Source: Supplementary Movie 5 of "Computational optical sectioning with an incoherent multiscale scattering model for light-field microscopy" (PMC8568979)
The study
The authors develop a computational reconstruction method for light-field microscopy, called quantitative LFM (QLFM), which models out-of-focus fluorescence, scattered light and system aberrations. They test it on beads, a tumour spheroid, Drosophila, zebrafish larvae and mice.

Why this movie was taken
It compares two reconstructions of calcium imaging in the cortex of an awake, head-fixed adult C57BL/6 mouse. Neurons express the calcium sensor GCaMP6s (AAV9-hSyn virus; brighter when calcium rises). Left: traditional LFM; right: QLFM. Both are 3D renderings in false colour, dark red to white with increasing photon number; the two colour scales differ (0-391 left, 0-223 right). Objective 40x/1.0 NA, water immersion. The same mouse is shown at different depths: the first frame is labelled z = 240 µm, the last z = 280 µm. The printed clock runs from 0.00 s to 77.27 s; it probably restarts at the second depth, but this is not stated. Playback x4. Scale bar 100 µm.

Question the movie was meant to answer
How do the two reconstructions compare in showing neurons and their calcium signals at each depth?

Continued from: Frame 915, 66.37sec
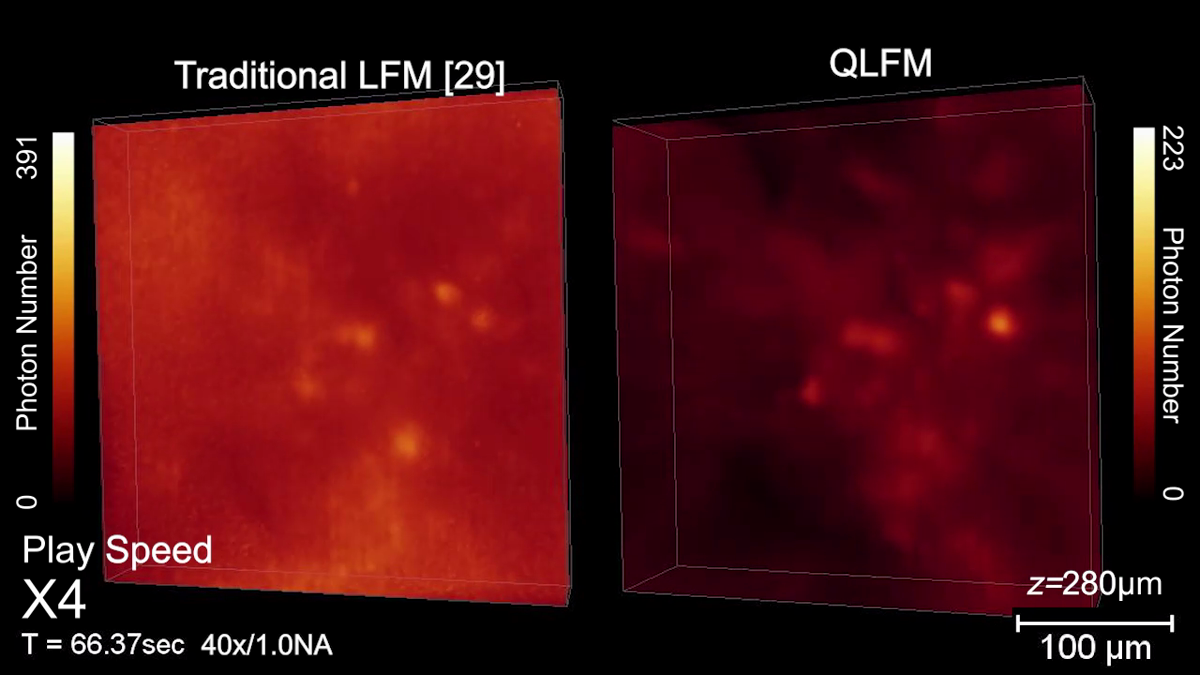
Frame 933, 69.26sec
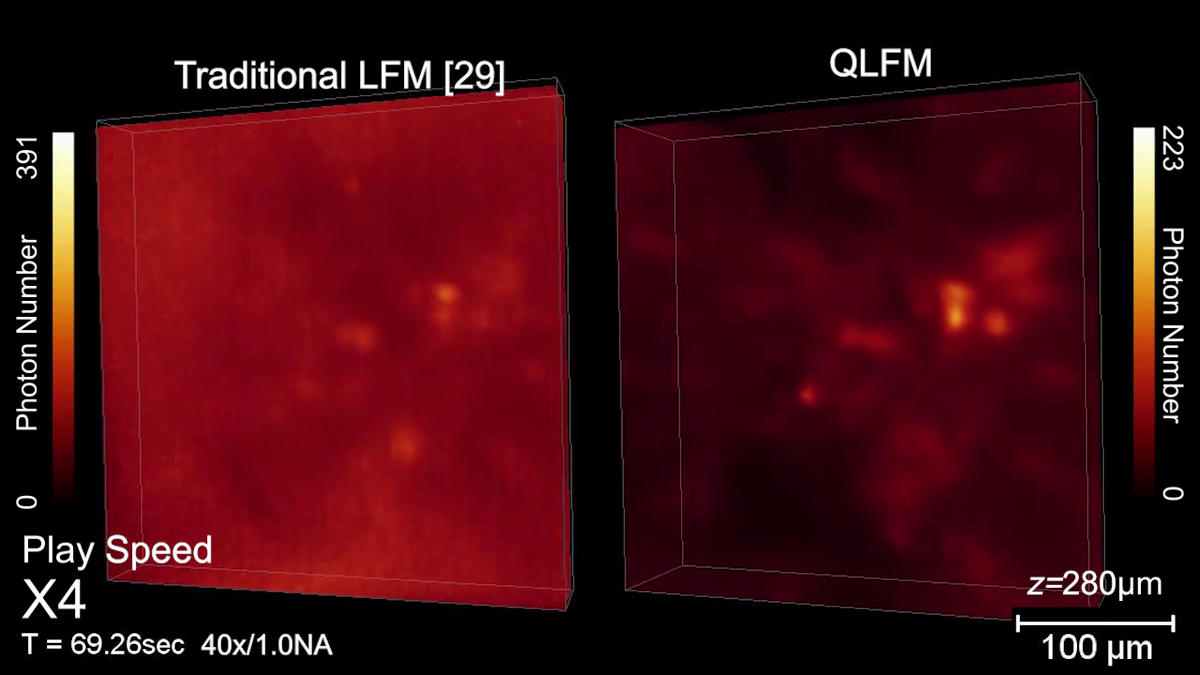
The shared rise collapses while firing concentrates in a small group of neurons around the recently bright soma. Traditional LFM's haze falls from about 66.7 s onward, and the soma toward the low group and the one low in the centre dim with it, consistent with neuropil and somata clearing calcium, though axial movement could contribute.

Against that decline, the bright soma's neighbour keeps climbing until about 68.5 to 69 s in both reconstructions, probably through continued spikes. A diffuse patch toward the far corner brightens by 68 s, clearest in QLFM, and could be several cells or neuropil. Then a source just below the neighbour emerges by 68.9 s and, within about 0.6 s of its onset, matches or exceeds it in QLFM. This late, steep rise favours a second neuron firing a burst over a dendrite of the first. Traditional LFM shows it only as a weaker spot.

The original bright soma slowly dims, so its sustained firing has probably slackened. Local shared input could link these cells, but their staggered onsets don't establish signal passing between them.

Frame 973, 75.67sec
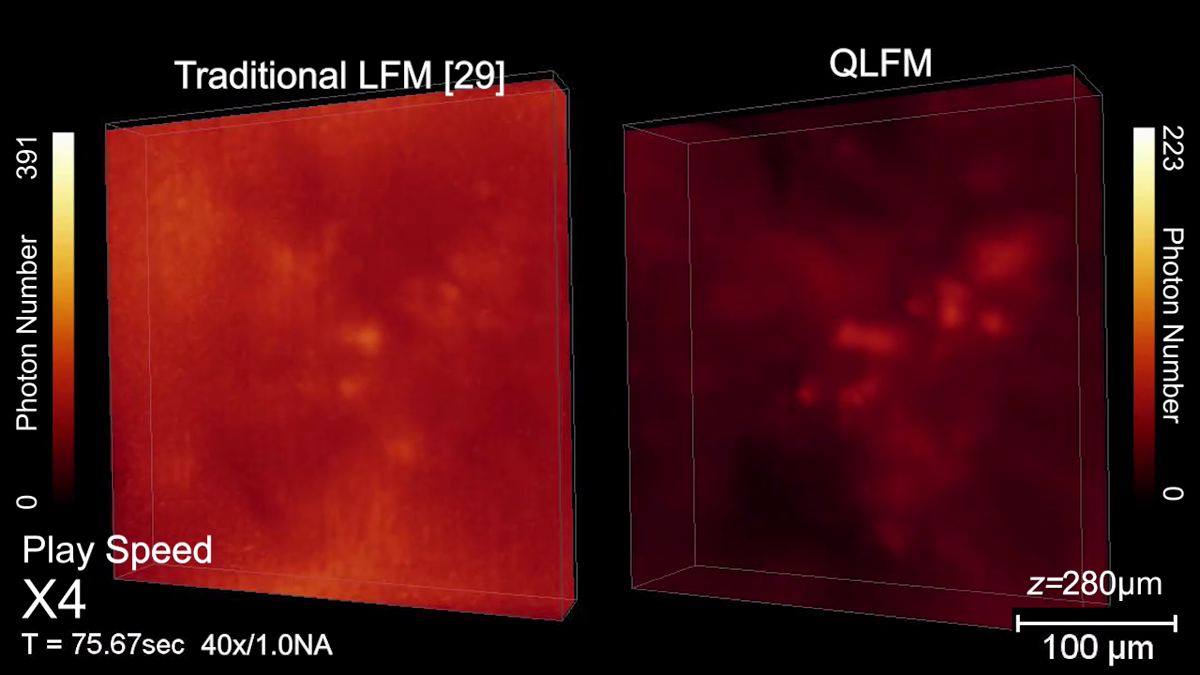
The locally active group clears its calcium, then a broader rise recruits neurons nearer the middle of the field. The late-firing source and the neighbour above it lose about 40% of their peak brightness within about three seconds in QLFM. They barely respond as traditional LFM's haze climbs from its low near 71 s to 75.7 s, so calcium clearance and slackened firing explain their fade better than a field-wide dimming.

By 73 s the source beneath the steady central soma, at the position of the one that lit near 52 s, switches on in both reconstructions, before the haze peaks, and the central soma itself gains light through 75.7 s. The cell low in the centre that fired near 66 s gains only slightly. QLFM shows the newly lit activity as small adjoining patches beside that compact soma, so more than one cell may contribute. The far-corner patch dims and then recovers, while a diffuse region on the opposite upper side brightens in both views. Shared input reaching somata and neuropil would fit this late rise, though axial movement or out-of-focus light could add to it.

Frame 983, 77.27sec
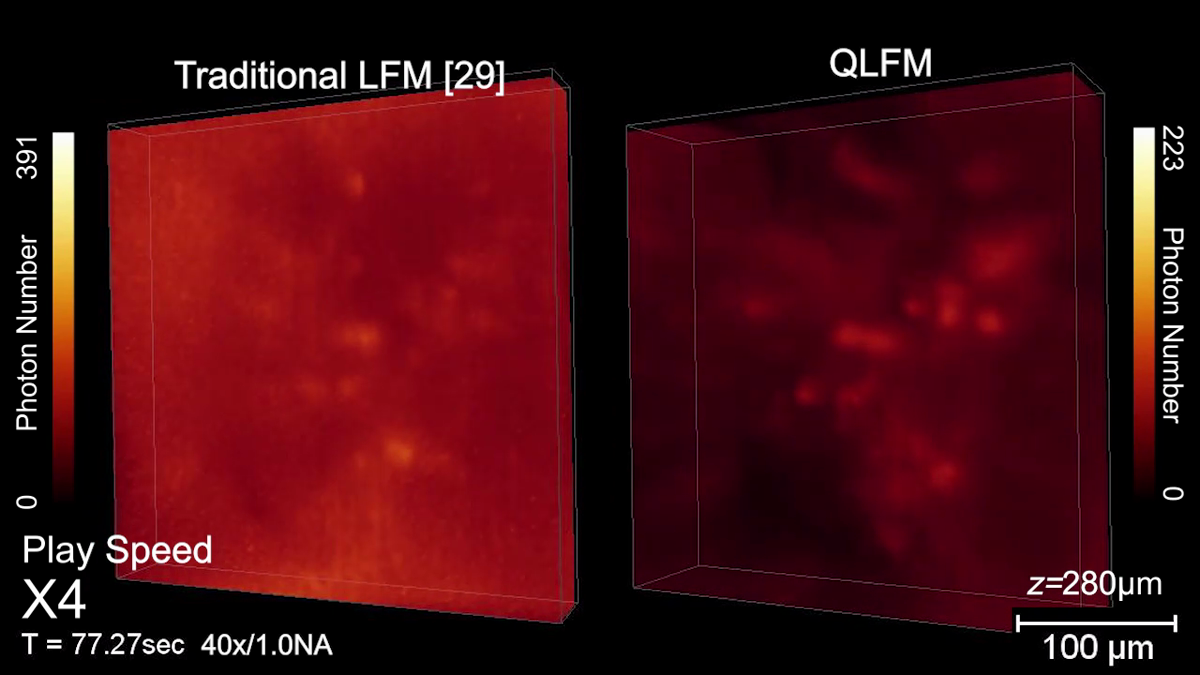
The broader rise subsides while neurons at separate sites fire against it. Traditional LFM's haze falls through 77.3 s and the steady central soma dims slightly, consistent with neuropil and somata clearing calcium, though axial movement could contribute.

Near the upper edge, a source switches on by 76.0 s and is distinct by 76.3 s, then starts to fade, as after a brief burst. Traditional LFM shows a compact spot, but QLFM shows an elongated patch, so this could be a soma with a dendrite, adjoining cells or reconstruction blur. The soma toward the low group flares by 77.0 s in both reconstructions, so local activity is better supported than around 66 s, when QLFM showed only a diffuse rise. A cell toward the left side emerges by 77.3 s, clear only in QLFM.

Beneath the central soma, the adjoining patches fade while the compact soma beside them nearly holds its light, favouring separate cells. Traditional LFM also separates these sources as its haze drops.

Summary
In this awake mouse cortex, spiking neurons admit calcium, GCaMP6s brightens, and pumps and exchangers then clear the load. Neurons mostly took turns, within repeated broader rises. At 240 µm, two neighbouring somata dominated at 0 s. Several cells jumped together near 4 s and again near 16 s, the haze rose again near 20 s, and a staggered wave followed; the lower soma was back at QLFM's ceiling by 23 s and fired in renewed bouts for about 30 s. A central soma flared near 33 and 53 s, and edge neurons rose as a group near 62 s. Two patches then brightened together by 72 s and again by 78 s.

At 280 µm, a second recording of the same lateral field, few neurons were bright at first. One low soma rose in three jumps to the ceiling by 8 s, then took about 10 s to lose half its signal. Later transients were weaker and scattered, with broader rises near 5, 14, 26, 32, 53, 66 and 76 s. Fast rises, often in steps, and slower falls fit bursts of spiking and calcium clearance, but neither spikes nor behaviour was measured.

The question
The movie answers it partly. At 240 µm the advantage is clear: at 0.00 and 44.57 s QLFM shows more compact neurons against a darker background, and resolves part of the diffuse band into small sources. At 280 µm it still suppresses haze and shows cells that traditional LFM misses, but its sources are dimmer and often elongated. At 52.26 s the central trio is plain in both views, and at 77.27 s traditional LFM shows some somata more compactly or strongly. Many transients appear in both. Different scales, saturation, a rotating view and no ground truth prevent judging accuracy or calcium signal size. The depths are not independent samples either: many sources recur at the same lateral positions, so the volumes probably overlap and share cells.

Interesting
The calcium signals fall slowly. Clear transients lost half their signal in about 2 to 10 s, mostly 4 to 5 s, in both reconstructions. Virally expressed GCaMP6s in awake mouse cortex has shown 1.8 ± 1.1 s, slower than in transgenic mice, perhaps because abundant sensor buffers calcium [PMC4177405]. Strong expression, continued firing or processing of the data could each explain the slower falls here. I am confident of the slow falls, not the cause. Simultaneous cell-attached recording and lower expression would test it.

The broader rises came partly with movement. At 48.7 s all sources jumped together by 2 to 3 µm as the haze rose, and smaller shifts accompanied rises near 21 s (240 µm) and 30 s (280 µm). Movement or arousal may drive neuropil, whose activity in other work is coherent over at least 200 µm while pairs of cells correlate far less [PMC5519560]; axial motion could also change the haze. Some neurons going the other way argue against motion alone. Confidence is moderate for the association, low for the cause. Running and pupil measurements, a calcium-insensitive marker and soma-targeted GCaMP would separate these.

Two patches about 130 µm apart rose together near 71 and 78 s, suggesting shared input. Confidence is low to moderate, as two coincidences could be chance. Longer recordings with shuffled-trace correlations would test this.

